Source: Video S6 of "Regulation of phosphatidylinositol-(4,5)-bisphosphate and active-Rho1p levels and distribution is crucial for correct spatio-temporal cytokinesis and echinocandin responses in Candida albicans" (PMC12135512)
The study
The authors use live-cell confocal imaging of fluorescently tagged proteins in the yeast C. albicans to follow the membrane lipid PI(4,5)P2 together with parts of the cell division machinery, in mutants of PI(4,5)P2 regulation (irs4, inp51) and in wild-type cells given the antifungal caspofungin, which inhibits the cell wall enzyme 1,3-β-D-glucan synthase.

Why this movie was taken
It belongs to the drug part of the study. Wild-type (SC5314) cells are exposed to caspofungin at 4× MIC. Green is CaPHx2-CaGFP, a PH-domain probe that binds PI(4,5)P2, a lipid of the plasma membrane's inner side. Red is actin (ACT1-CaRFP); yellow is where green and red overlap. After a title card, there is a single merged view of several cells. The matching figure uses 3-min intervals; the movie's own interval is presumably the same but is not stated. No clock or scale bar is visible in the frames supplied.

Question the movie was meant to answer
During caspofungin exposure, where are actin and PI(4,5)P2 in the cell, and how do their positions relate over time?

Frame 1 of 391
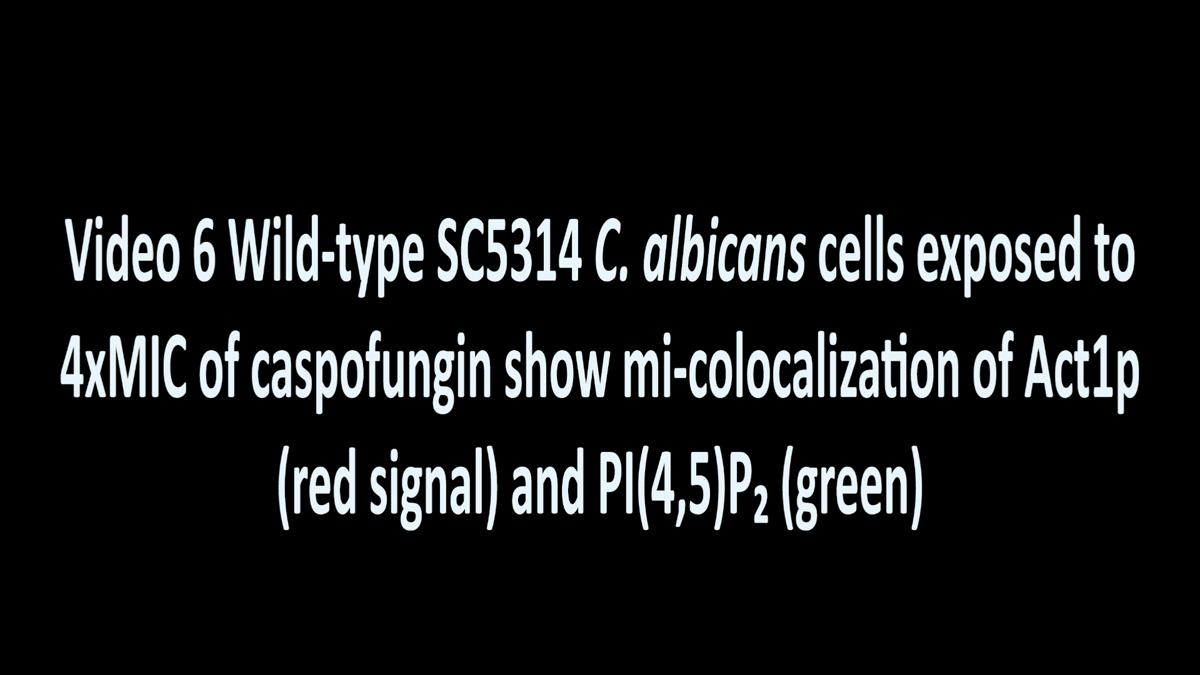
Wild-type *Candida albicans* yeast grow by adding membrane and wall at the bud, and they divide by closing an actomyosin ring at the bud neck while a chitin-rich primary septum is laid down behind it. In yeasts generally, PI(4,5)P2 is made on the inner leaflet of the plasma membrane, where it recruits proteins that organise septins, endocytosis and wall-stress signalling. Actin normally forms endocytic patches crowded at growing buds, cables that guide secretory vesicles, and the ring at the neck, so lipid and actin should meet at the cortex of buds and necks.

Caspofungin blocks 1,3-β-D-glucan synthase, itself a plasma membrane enzyme, and so weakens the wall against turgor. The experiment asks whether that stress also rearranges the lipid, followed with the CaPHx2-CaGFP probe, and actin, followed with Act1-CaRFP, and whether the two still coincide.

No cell is visible yet, so the state of the system is unknown: this frame is a title card naming SC5314 at 4× MIC. Its "mi-colocalization" is probably a typo for mis-colocalization, which is the authors' reading and remains to be tested. Overlap in the merge will show proximity within optical resolution, not binding.

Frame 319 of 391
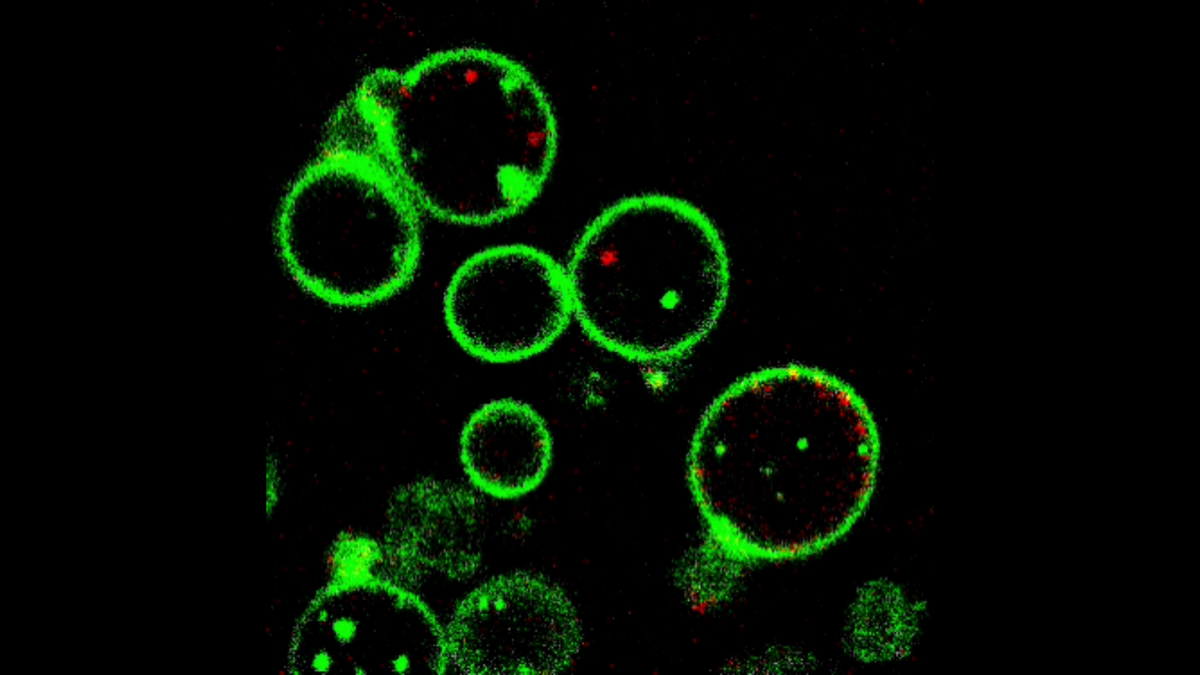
The treated cells hold PI(4,5)P2 in two pools: the CaPHx2 probe lines the whole plasma membrane, and several cells also carry intense probe-rich patches, some joined to the membrane and others seemingly free inside. The patches could be membrane infoldings, as in *C. albicans* lacking the PI(4,5)P2 phosphatase Inp51 [PMC5753163], or internalised membrane; one optical plane cannot separate these.

In mother cells actin mostly lies elsewhere. Two cells have isolated Act1 spots well apart from their PI(4,5)P2 patches. In the largest cell, actin puncta line the cortex away from a probe-rich site where a dim, probably out-of-focus bud seems attached, and some overlap the membrane lipid; actin also marks that bud's far end. Patches spread over a mother cortex suggest partly depolarised actin, which wall stress causes in *S. cerevisiae* through Rho1–Pkc1 [PMC2699537].

The small bud on the lower-left mother looks normally polarised instead: it is rich in PI(4,5)P2 and packed with Act1 puncta, which the strong probe signal nearly hides, while its mother has few. Mis-colocalization is therefore partial and varies between cells. With no earlier view or untreated cells, its onset and dependence on drug remain open.

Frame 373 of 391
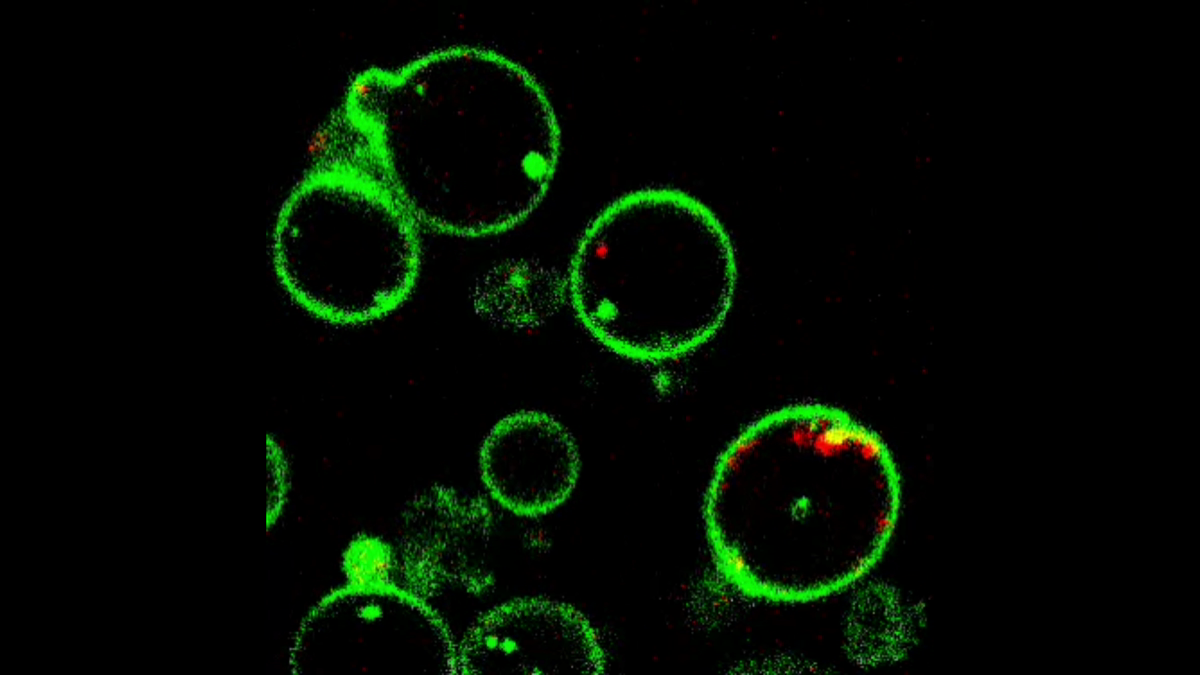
In the largest cell, actin gathers first and PI(4,5)P2-rich membrane follows. Scattered cortical puncta give way early to a large clump roughly opposite the presumed bud, while a smaller clump grows and then shrinks. The cell also shifted by about half its radius just then, so rolling may have brought the clump into view. The clump persists with the cell nearly still, and only later does the lipid lining bulge inward beneath it, becoming a distinct fold that actin partly covers. Actin may thus be pulling membrane in, or holding an infolding that cannot be released; no bud emerges there. The presumed bud's actin signal fades, but so does its lipid, so focus may explain that.

Actin foci differ in stability. The upper cell's isolated spots vanish within one acquisition, whereas the middle cell's spot stays near one place throughout while lipid bodies shift around it. Fission yeast endocytic patches last about 20 s [PMC6977972], so this spot and the clump are probably stable aggregates or repeatedly renewed sites.

The lower-left bud keeps its actin puncta; a lipid body joins the membrane at its neck, then sits just below it, while the mother's other bodies leave view. Some bodies briefly look ring-like, favouring vesicles or cross-cut infoldings. The small cell beside the middle cell loses its outline at the end, probably leaving focus.

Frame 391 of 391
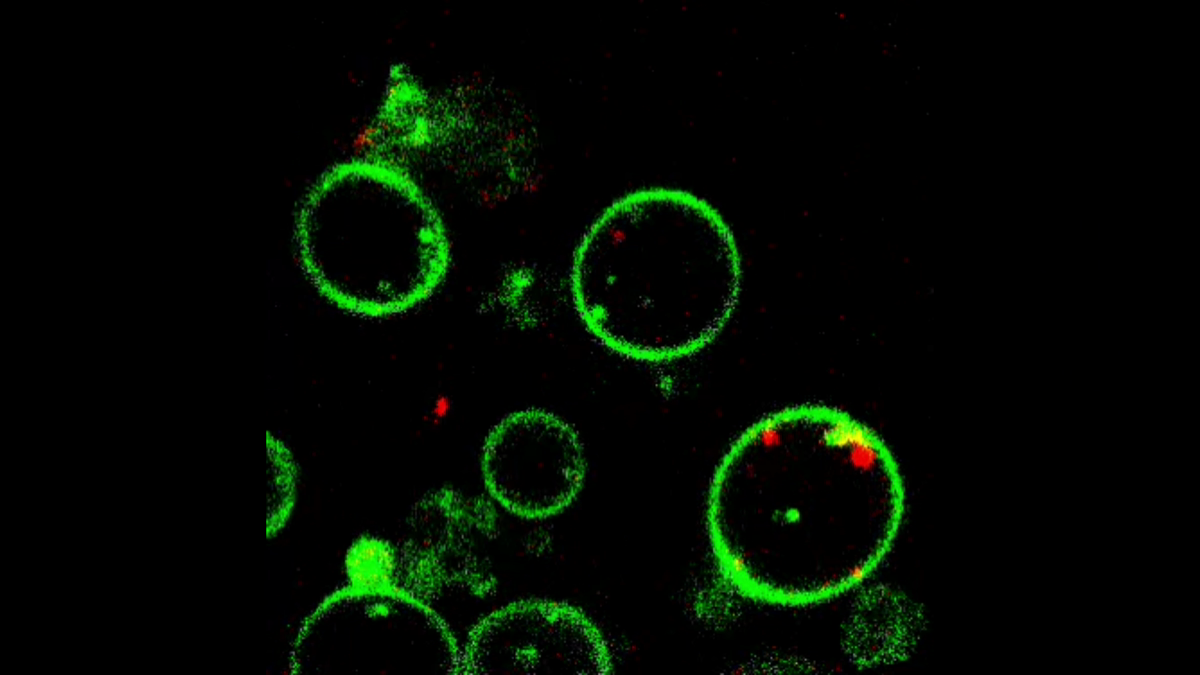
In the largest cell, the actin cluster first spreads farther along the mother cortex, then pulls back into two compact clumps while its bright signal falls by about a quarter. The PI(4,5)P2-rich inward fold outlasts this change. The larger clump's brightest part now lies beside the fold, but weaker actin still covers about two thirds of it. The lipid fold therefore seems more stable than the actin on it, as expected of an infolding that actin helped make or is trying to clear; the movie cannot say which. Still no bud forms there, and the central PI(4,5)P2 body stays free of bright actin.

In the middle cell, the actin spot slides along the cortex, with little net inward movement, and loses almost half its signal. Its main PI(4,5)P2 body shrinks in section as it comes to abut the membrane, so the two remain uncoupled. The lower-left bud still holds actin puncta within its PI(4,5)P2-rich interior.

The large budded cell loses its membrane outline in the last image. Its hazy round footprint, with scattered actin specks, and its displaced neighbour suggest that it rolled out of focus; lysis is not shown. Bright Act1-channel particles lie outside the cells at a different place in each of the last two images. They may be one drifting piece of debris, so isolated spots need caution.

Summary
Yeast normally hold PI(4,5)P2 on the inner plasma membrane and deliver actin patches and cables to buds and necks, so lipid and actin meet where wall is built. Caspofungin blocks glucan synthesis at that membrane. Frames 1–318 are a title; the cells appear in nine successive images, each held for nine frames (the last for one). At the figure's 3-min spacing, which the movie does not state, they span about 24 min.

At frame 319, the CaPHx2 probe lined the plasma membranes and marked bright patches or internal bodies in several cells. Act1 formed isolated spots in two cells, scattered cortical puncta in the largest, and a cluster of puncta inside the lower-left mother's PI(4,5)P2-rich bud. By frame 337, the largest cell's actin formed a large clump on the mother cortex, roughly opposite its presumed bud, although the cell had also shifted. A PI(4,5)P2-rich fold grew under it afterwards, distinct from frame 364. By frame 391, the actin had partly withdrawn into two clumps while the fold remained. Internal lipid bodies moved or changed shape without bright actin. Two cells lost their outlines late, at frames 373 and 391, probably by leaving focus; lysis was not shown.

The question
The movie answers this partly. PI(4,5)P2 lies along the plasma membrane and in patches or internal bodies; actin lies in a few spots, in cortical clumps and in one small bud. In mother cells they are mostly separate: two cells have actin spots distant from lipid patches at frame 319, and the middle cell's spot stays distinct from its lipid bodies through frame 391, although bodies pass close to it. Separation is incomplete. Act1 puncta fill the PI(4,5)P2-rich lower-left bud in every image, as normal polarity would predict, and actin covers most of the largest cell's lipid fold from frame 364 to 382 and about two thirds of it at 391. Few cells have clear actin signal, only one optical plane is shown, and there is no untreated control, so onset and drug dependence remain unresolved.

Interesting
1. In the largest cell actin came first and the PI(4,5)P2-rich fold second, by about three images (perhaps 9 min). Actin may pull membrane inward, or gather where endocytosis stalls and membrane then piles up. In the companion irs4/inp51 mutant movie, one cell likewise carries actin spots on a PI(4,5)P2-rich inward projection, so failure to clear the lipid could be shared. I am fairly confident of the order in this one cell, but not of the cause. Imaging Abp1 or Sla1 with FM4-64 every few seconds, with latrunculin, would test it.

2. The lower-left mother's small bud is filled with probe and holds about 6–11 actin puncta in each image. Its outline widens only by about 10% from frame 319 to 391, within what a focus change could cause. It may be growing slowly with intact polarity while the wall is stressed; arrest is not shown. Confidence is high for the actin and low for the growth rate; z-stacks, a timed untreated control and drug washout would help.

3. Internal PI(4,5)P2 bodies move without bright actin and sometimes look ring-like, and one settles at the lower-left bud's neck. They may be vesicles or cross-cut infoldings, positioned independently of actin or by diffusion. Confidence is moderate that they lack bright actin, low on identity. Electron microscopy, membrane-dye access and latrunculin would distinguish these.

